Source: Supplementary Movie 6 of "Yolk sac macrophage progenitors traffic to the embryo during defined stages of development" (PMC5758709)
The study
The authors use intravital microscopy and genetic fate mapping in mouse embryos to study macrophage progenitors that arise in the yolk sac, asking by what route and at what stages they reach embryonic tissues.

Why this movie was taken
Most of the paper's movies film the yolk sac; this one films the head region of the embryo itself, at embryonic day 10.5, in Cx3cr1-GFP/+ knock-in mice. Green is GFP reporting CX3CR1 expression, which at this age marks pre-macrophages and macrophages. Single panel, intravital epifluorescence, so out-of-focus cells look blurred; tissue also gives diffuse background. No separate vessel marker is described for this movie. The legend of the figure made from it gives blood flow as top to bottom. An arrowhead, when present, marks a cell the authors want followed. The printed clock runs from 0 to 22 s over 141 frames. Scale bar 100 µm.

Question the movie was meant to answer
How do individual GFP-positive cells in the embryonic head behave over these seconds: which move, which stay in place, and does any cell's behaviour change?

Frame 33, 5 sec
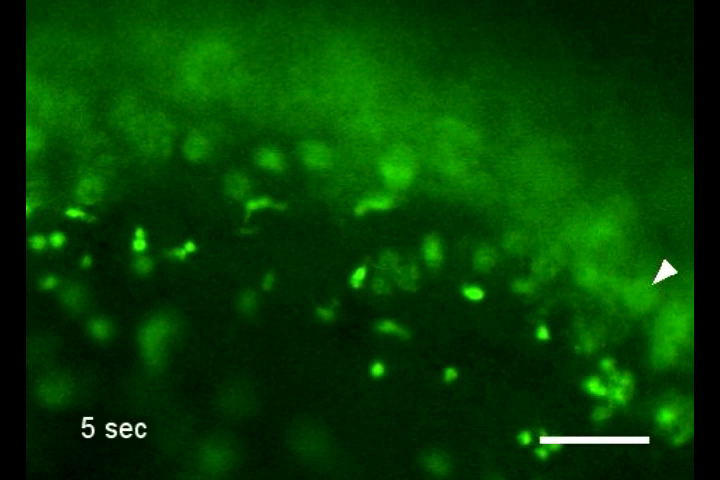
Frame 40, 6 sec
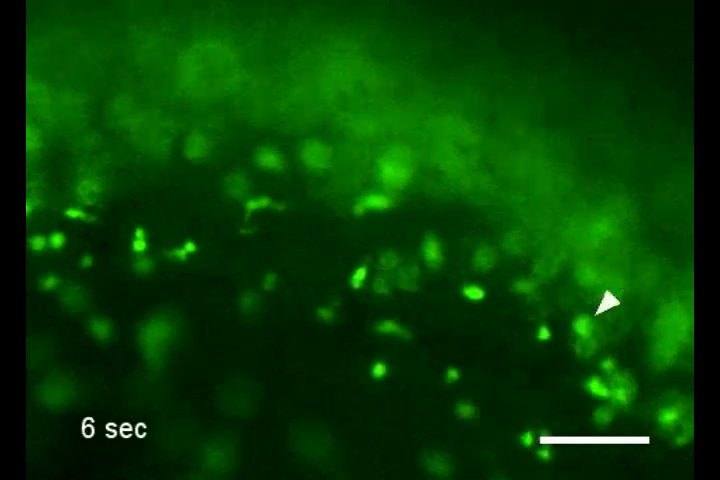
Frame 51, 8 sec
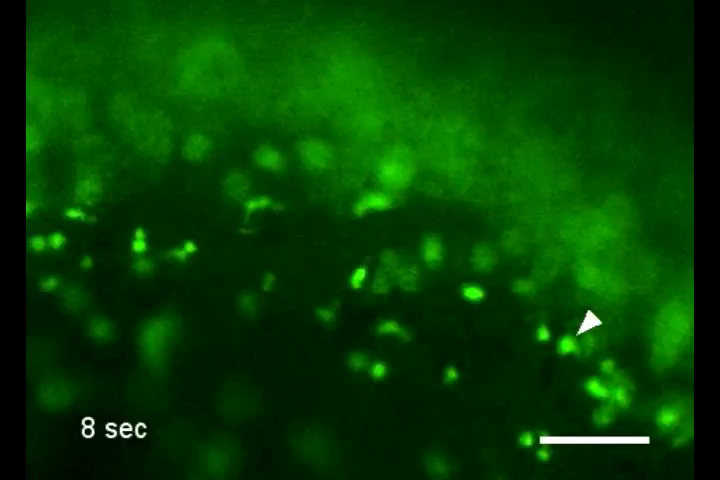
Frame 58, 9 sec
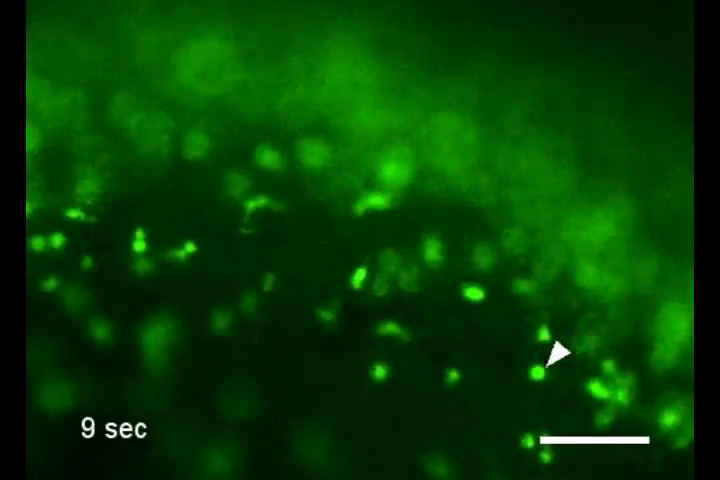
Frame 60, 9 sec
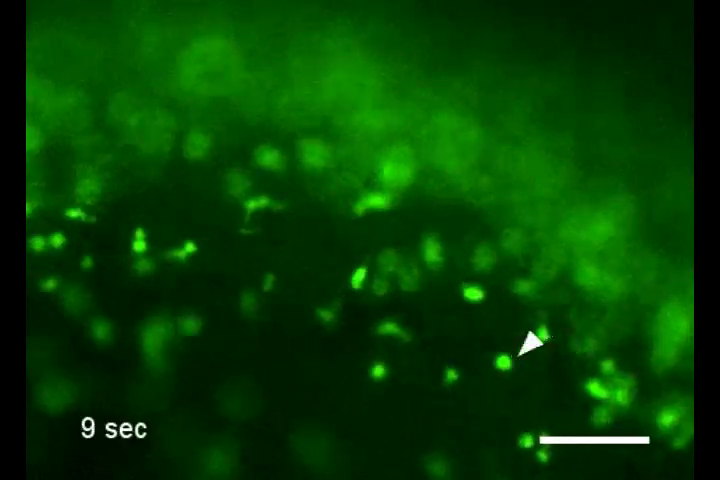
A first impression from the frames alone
One blood-borne cell brakes, releases, travels on, brakes again and stops. Frames show the marked CX3CR1-expressing cell arriving near 100 µm/s and creeping at about 15 µm/s around 6-8 s. It regains 60-80 µm/s, slows again from about 11.5 s, and holds one place for about 8 s to the end. It stays round and sharp, with no spreading. Leukocytes in adult vessels are known to tether, roll and then adhere. A reversible first braking followed by a lasting second one would be an unusual direct view of stepwise capture of a pre-macrophage in embryonic head vessels. The adhesion reading is inference, because vessels are unmarked and stalled flow or lodging could look the same.

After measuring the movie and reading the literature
Blood-borne macrophage precursor slows, speeds up, then stops
In a live mouse embryo's head, one of four travelling macrophage precursors slowed at a bend, sped up again and then stopped at a fork; whether it was gripping the vessel wall could not be tested, because the movie does not show whether blood was still flowing past it.

The key test cannot be run: nothing in this movie reports blood flow past the marked cell once it stops. What can be said is about movement, in one of four travelling cells.

The first reader's description is right. The movie holds 57 distinct images about 0.39 s apart. The marked cell comes out of the haze at about 65-100 µm/s, falls to 9-23 µm/s between 6.6 and 8.2 s, regains 50-83 µm/s, slows again from 11.3 s and is almost still from 12.9 s to the end. Local drift is at most about two pixels, so this is not stage movement.

The first slowing overlaps with a change of depth: blur halves while in-plane speed drops. Blur is then steady for about 2 s at 9-23 µm/s, near the authors' yolk-sac rolling mean of 25 µm/s, and the drawn vessel bends near here. Another cell moves at 56-91 µm/s meanwhile, so flow had not paused across the field. That other cell, if its track is correctly joined, itself dipped to 12 µm/s and left without stopping. So two of four cells dip and release, though only the marked cell stays slow for three or more samples. Bends, pulsing flow and wall contact all remain open.

The second slowing is the better case for attachment. Speed decays over about 2 s, with one hop, at a fork in an outline wider than the cell. Two measurements weaken it. The cell blurs and dims slightly as it stops, and no other travelling cell was detected after frame 68, against three before. If arrivals were random that is about a 4% chance, so stalled flow is a serious rival.

The source paper reports the ending: Fig. 2f and the movie legend name adhesion, with panels at 0, 30 and 60 s, longer than the 22 s movie. It reports rolling and transient re-adhesion only for yolk sac, and Movie 2 shows one marked yolk-sac cell holding, shifting and leaving. I did not find the slow-and-release in the head described or plotted. Rolling then arrest is textbook leukocyte behaviour, and a fetal imaging guide says surgery alone causes some rolling and adherent leukocytes.

So this is a real but single event: a new site for a known kind of behaviour. Stepwise capture is possible, at about one in five. A plasma or red-cell tracer with labelled endothelium, scored over many cells and in depth, would decide.

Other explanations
1) First slowing is mainly geometry (rise into focus plus bend). FOR: width halves to f43, amplitude rises to f53, path turns. AGAINST: width flat in f43-53 at 9-23 µm/s. About 45%. 2) First slowing is local slow or pulsing flow. FOR: cells A, B and D vary two- to three-fold or more between samples, C/D slows and leaves, and 2.5 Hz sampling would alias a heartbeat. AGAINST a field-wide pause: D moves fast at that time; flow in M's own vessel is untested. About 25%. 3) Final stop is stalled flow. FOR: three other travelling cells in the first 10.7 s and none in the last 11.5 s; if arrivals were random, about a 4% chance (my arithmetic, small numbers). AGAINST: only weak evidence, a dim object at the bend that keeps changing, with controls partly as variable, and a gradual halt, which stalling could also give. About 30%. 4) Lodging at the fork. AGAINST: outline wider than the cell, cell round; outline is hand-drawn. About 15%. 5) Drift, repeated frames or wrong clock as the cause of the speed pattern: excluded; a clock error would scale speeds, not create the pattern.

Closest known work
Nearest, opened: PMC5758709 (source): same cells, rolling and transient re-adhesion in yolk sac, and the final attachment of this very cell. Left as new: only the slow-and-release on the way to that attachment, in one head cell. PMC7858264 (opened, passages only): guide to imaging leukocyte rolling, adhesion and migration in fetal mouse vessels, with yolk sac and brain listed as tissues; says surgery alone causes some rolling and adherent leukocytes, a possible non-developmental cause here; differs in cell type. PMC5078115 (search result, not opened): fetal and preterm leukocyte cascade review. PMC3656870 (search result, not opened): monocyte tether arrest in vitro. PMC3713423: could not be opened, so earlier description there is not excluded.

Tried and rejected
Haze texture as a flow readout during the arrest: noise and compression too similar across windows. Tissue jitter as a heartbeat readout: sub-pixel jitter alternates with frame parity and was not interpretable. Clock wrong by about 2.7x (57 images against the 60 s figure): Movie 3 speeds fit the printed clock, so a longer source recording is more likely (inference). Static-cell distances against the Fig. 2f bar differ from the movie by roughly 20% by eye, so absolute speeds carry that uncertainty; ratios do not. No second cell was seen on the marked route, so whether slowing belongs to the place or the cell could not be tested. My first filing put adhesion at 65% and the novel case at 25%; both are lowered after counting cells before and after f68 and noting the depth change at the stop.

